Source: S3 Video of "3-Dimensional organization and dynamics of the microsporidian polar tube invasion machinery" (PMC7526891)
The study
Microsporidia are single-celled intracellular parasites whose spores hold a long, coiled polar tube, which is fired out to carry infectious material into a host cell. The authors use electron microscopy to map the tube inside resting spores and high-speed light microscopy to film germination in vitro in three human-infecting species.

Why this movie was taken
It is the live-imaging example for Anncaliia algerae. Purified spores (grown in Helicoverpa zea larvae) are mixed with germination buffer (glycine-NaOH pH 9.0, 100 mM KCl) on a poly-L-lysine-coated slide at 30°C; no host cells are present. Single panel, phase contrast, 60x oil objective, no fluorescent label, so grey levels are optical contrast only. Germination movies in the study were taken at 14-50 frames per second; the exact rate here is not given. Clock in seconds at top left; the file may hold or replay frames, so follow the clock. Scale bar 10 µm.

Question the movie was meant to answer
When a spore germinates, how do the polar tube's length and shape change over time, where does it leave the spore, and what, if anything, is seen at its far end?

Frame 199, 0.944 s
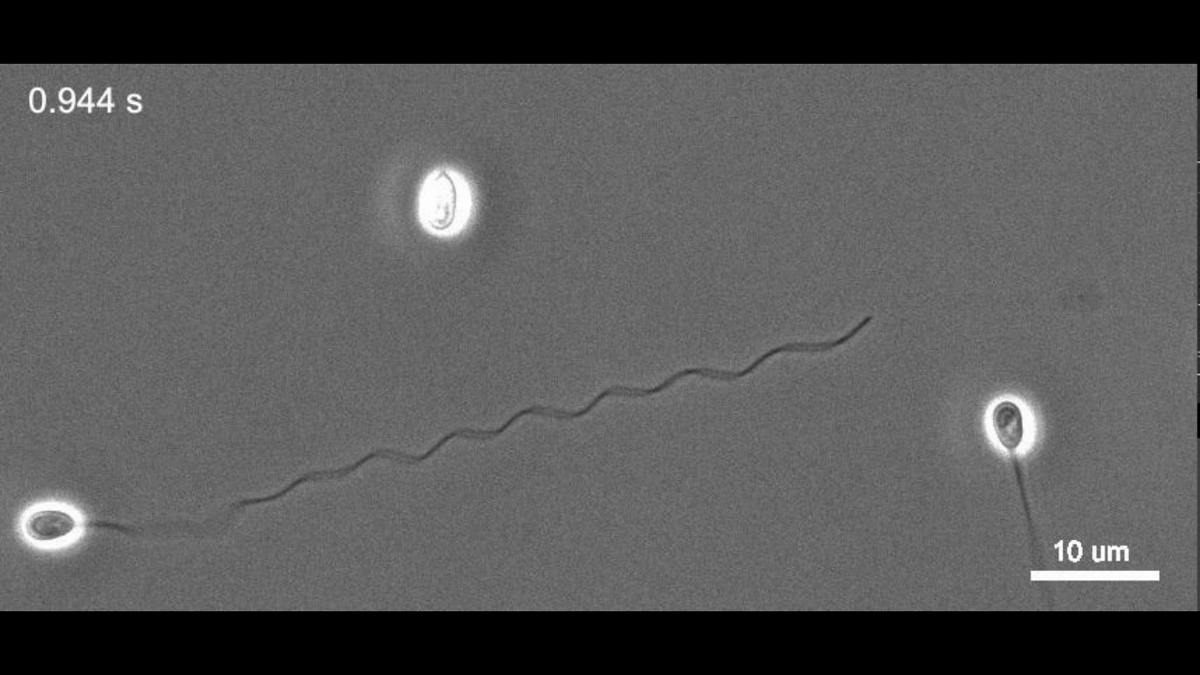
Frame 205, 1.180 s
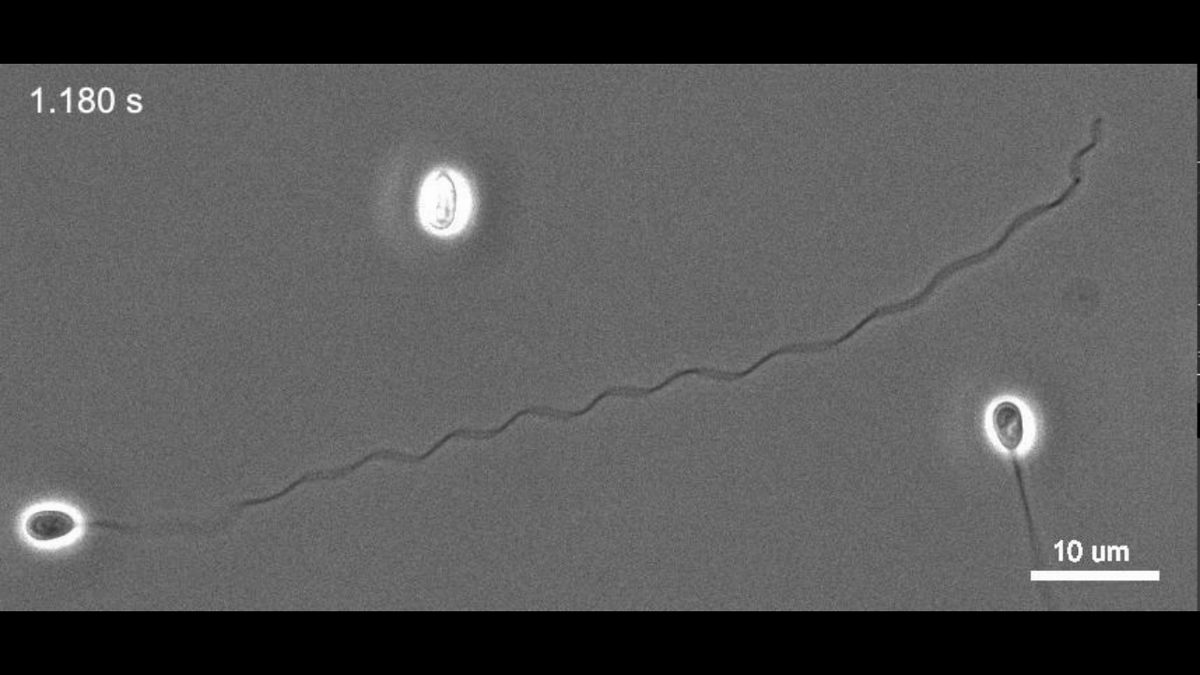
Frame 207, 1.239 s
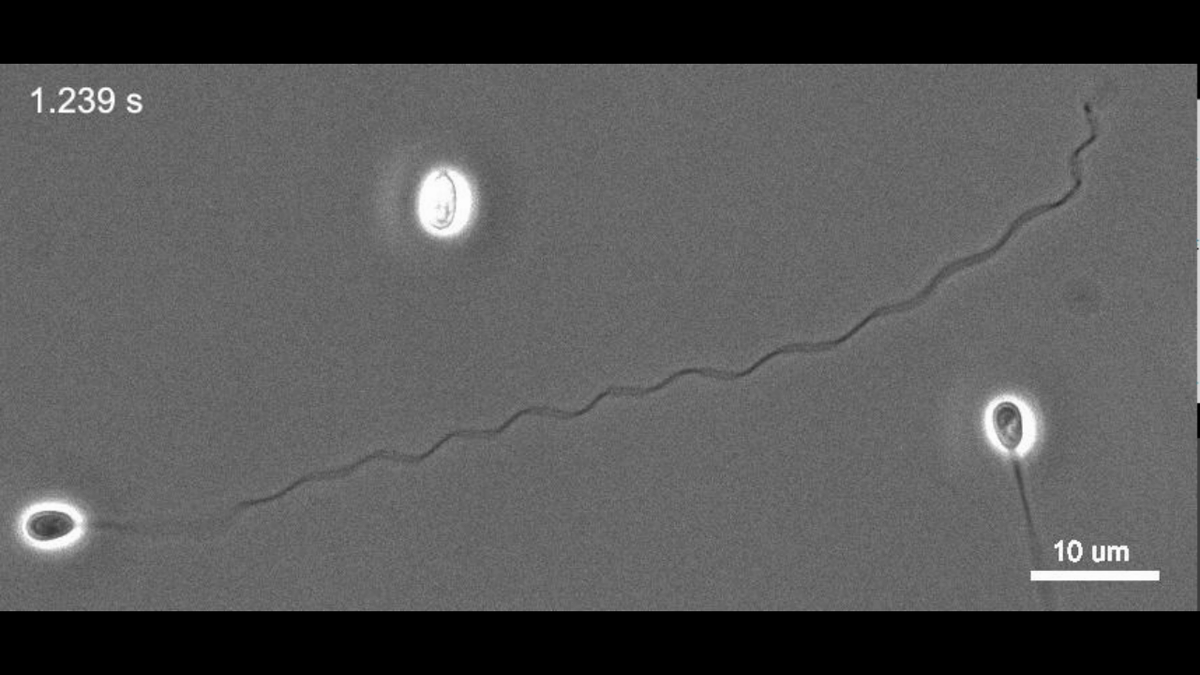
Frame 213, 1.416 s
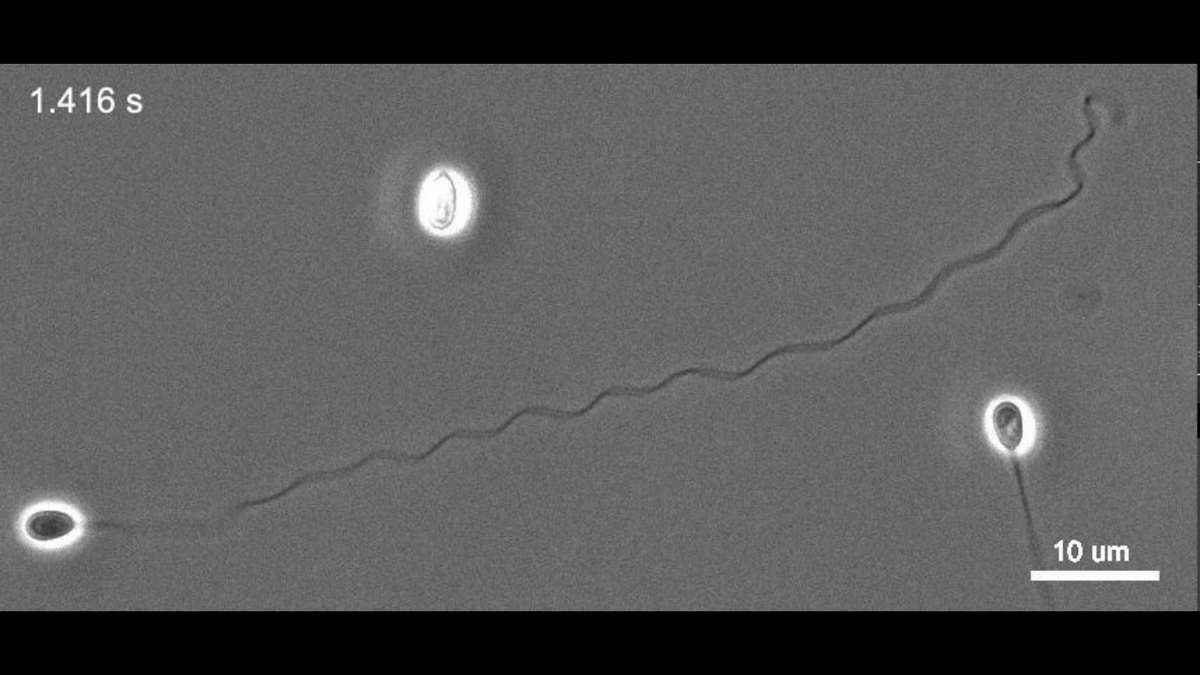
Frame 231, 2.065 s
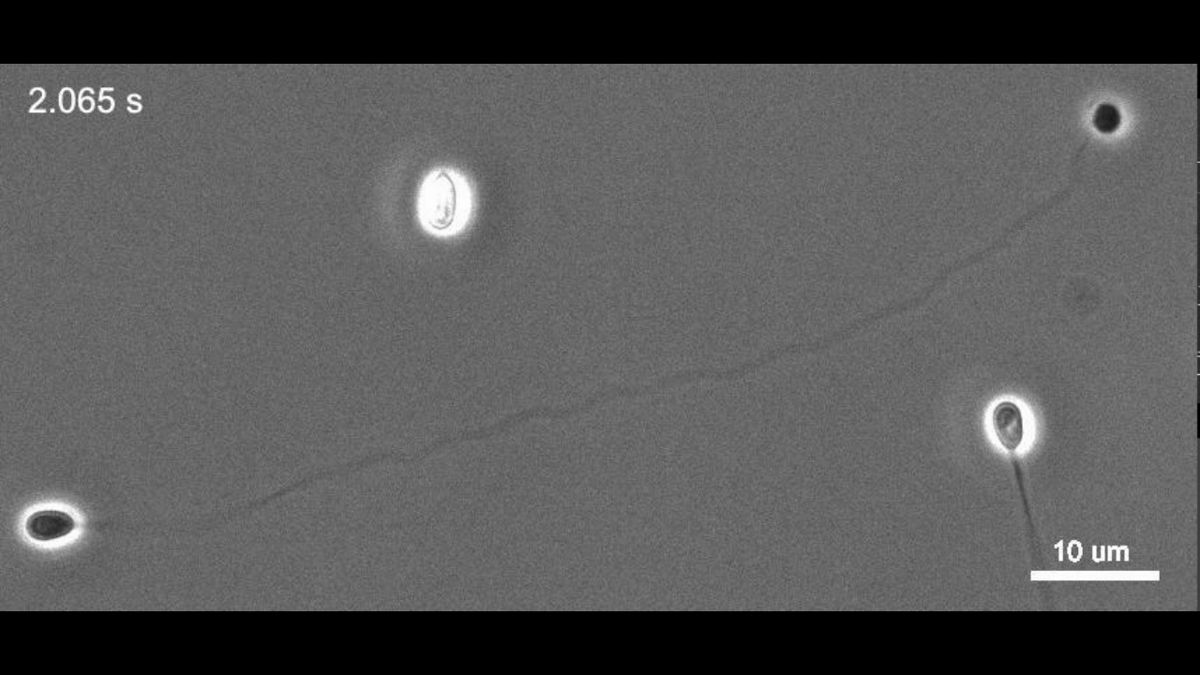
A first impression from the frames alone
Extension and cargo release are separate events: the tube stops, waits, then discharges within about 0.1 s. Tube advance collapses after about 1.24 s and the tube lies still from about 1.53 to 1.888 s. A body then appears at 1.947 s and is already about 2.1 µm wide at 2.065 s. If the roughly 5 µm³ body (assumed spherical) had filled most of the roughly 95 µm tube, its trailing material crossed tens of micrometres in about 0.1-0.2 s. That is several hundred µm/s, faster than the tip ever advanced. Continuous pressure-driven ejection would not obviously predict a pause followed by a faster second stroke. A gate or plug at the tip, a looped end that blocks flow, or slow pressure rebuilding could explain it.

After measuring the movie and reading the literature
Tube stops, waits, then cargo bursts out
The parasite's firing tube reaches full length, sits nearly still for about half a second, and only then does its cargo burst from the tip within about a tenth of a second; the authors reported this pause themselves and a later paper modelled it.

What triggers the discharge is not tested here: the spore outline was not measured and tip opening cannot be seen. What can be tested is whether growth and delivery are separated in time, and in this one Anncaliia algerae spore they are. The quarter-speed part of the file holds 50 separate images, one per 0.059 s, so the wait is not a held frame. The in-focus tube reaches about 91 µm by 1.24 s. Its end curls out of focus, and change there falls to camera noise from about 1.59 to 1.89 s. At 1.947 s it jumps several-fold. A body grows from 0.7 to 2.0 µm across in 0.12 s while the dark shaft clears.

The labelled nuclei in S11 do the same. They enter as a thread, peak near 320 µm/s, slow to about 4-13 µm/s for more than half a second, then round a hook and gather in a compact body within about 0.1 s. Of three other movies with a complete discharge, S11 and, briefly, E. intestinalis S5 show a static phase; E. hellem S4 does not clearly. The claim is therefore kept to A. algerae.

Several measurements count against a clean stop followed by complete release. The nuclei creep rather than stop. In S3 the spore core and proximal shaft fade during the pause, though the core brightens again later. The body keeps growing to 2.55 µm over the next 0.8 s, so only about half of its final apparent volume is present after the burst; swelling and further delivery are not separated. The last stroke is not shown to be faster than earlier movement: in S11 both strokes have similar single-frame speeds. A loop that blocks flow looks unlikely, since the nuclei round a hook in one frame.

None of this is new. The source paper divides firing into elongation, static and cargo-emergence phases and colours them on an A. algerae kymograph tied to S3. It gives a static time of 790 ± 360 ms for 20 spores, reports that nuclei pause in all seven movies, and plots the abrupt last jump. A 2024 eLife paper replots these data and argues that pushing cargo on after extension stops needs an additional mechanism, proposing inward buckling of the spore wall or bubble formation (PMC10942582). A 2023 review lists delayed opening of the tube end. Filming spore shape and labelled cargo together would separate these; the eLife authors suggest a similar test. The finding is real but already reported, so its interest is low.

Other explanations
1. DELAYED OPENING OF A CLOSED TIP OR PLUG (about 30%). For: loop still and nothing seen at the tip, then sudden release. A review lists this idea, citing Frixione 1992 (PMC10381864). Against: nuclei creep forward in S11, so not an absolute block, though a compacting column could creep. Not separable here.
2. LOOPED END BLOCKS FLOW (about 10%). For: the tube ends in a hook in both S3 and S11. Against: in S11 the thread rounds the hook in one frame, and S5 has a short static phase with no obvious hook. The needed test, pause against loop formation in many spores, cannot be run on these movies.
3. ONE CONTINUOUS STROKE, the wait being travel time from the spore (about 10%; the source's phase 2 hypothesis). For: spore core and proximal shaft keep fading, and the body keeps growing after the burst. Against: the nuclei are already far down the tube and nearly halted.
4. FOCUS ARTEFACT hiding a slow body (about 3%). For: the end is defocused after about 1.3 s. Against: the in-focus shaft clears abruptly at the same moment and the labelled nuclei show the same two stages.
5. HELD OR DUPLICATED FRAMES. Excluded.

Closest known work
NEAREST: PMC7526891 (opened; the source). Same movie, same three phases, static time for 20 spores, nuclear pause in 7 of 7 movies. It does not, in what I read, measure loss of tube darkness or give a separate speed for the last stroke.
PMC10942582 (opened; eLife 2024): replots the same data, calls it a two-stage process with a long pause and abrupt expulsion, argues that cargo cannot be pushed further after extension stops without another mechanism, and proposes spore-wall buckling (22 of 25 germinated spores buckled; all nucleus-expelled spores buckled) or bubble formation or cavitation. This is the first reader's argument with mechanisms added.
PMC10381864 (opened; review): lists late opening of the distal end, or a fall then rise in driving force.
PMC10931468 (opened): cargo-filled tubes are wider than empty ones, which fits a tube fading as it empties; no pause in the passages read.
PMC10865828 (opened): membrane and nuclei move through the tube in N. bombycis; no pause timing in the passages read.
PMC12585474 (opened): an abstract only. Frixione 1992 was not opened.
LEFT AS NEW: only single-spore details (fading during the pause, clearing time of the shaft). Nothing of substance.

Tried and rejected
Repeated or spliced frames as the cause of the stillness: rejected.
Focus change at the curl as the whole explanation: rejected.
Second stroke faster than any earlier motion: not supported by the nuclei in S11. The trailing end moves at least about 320 µm/s in the last stroke, against a centroid peak of about 320 µm/s and end-point peaks of about 307 µm/s in the first; all are single-frame values.
A fixed-path kymograph was sensitive to sideways tube shift, so a profile that allows lateral movement was used; the loss of darkness persisted.
Terminal segment clearing last: dropped as evidence for a tip gate, because the segment lies beside the growing body.
S7 as a repeat: dropped, since it has no discharge.
Not run: spore outline at discharge (buckling), pause against loop formation or osmolarity.

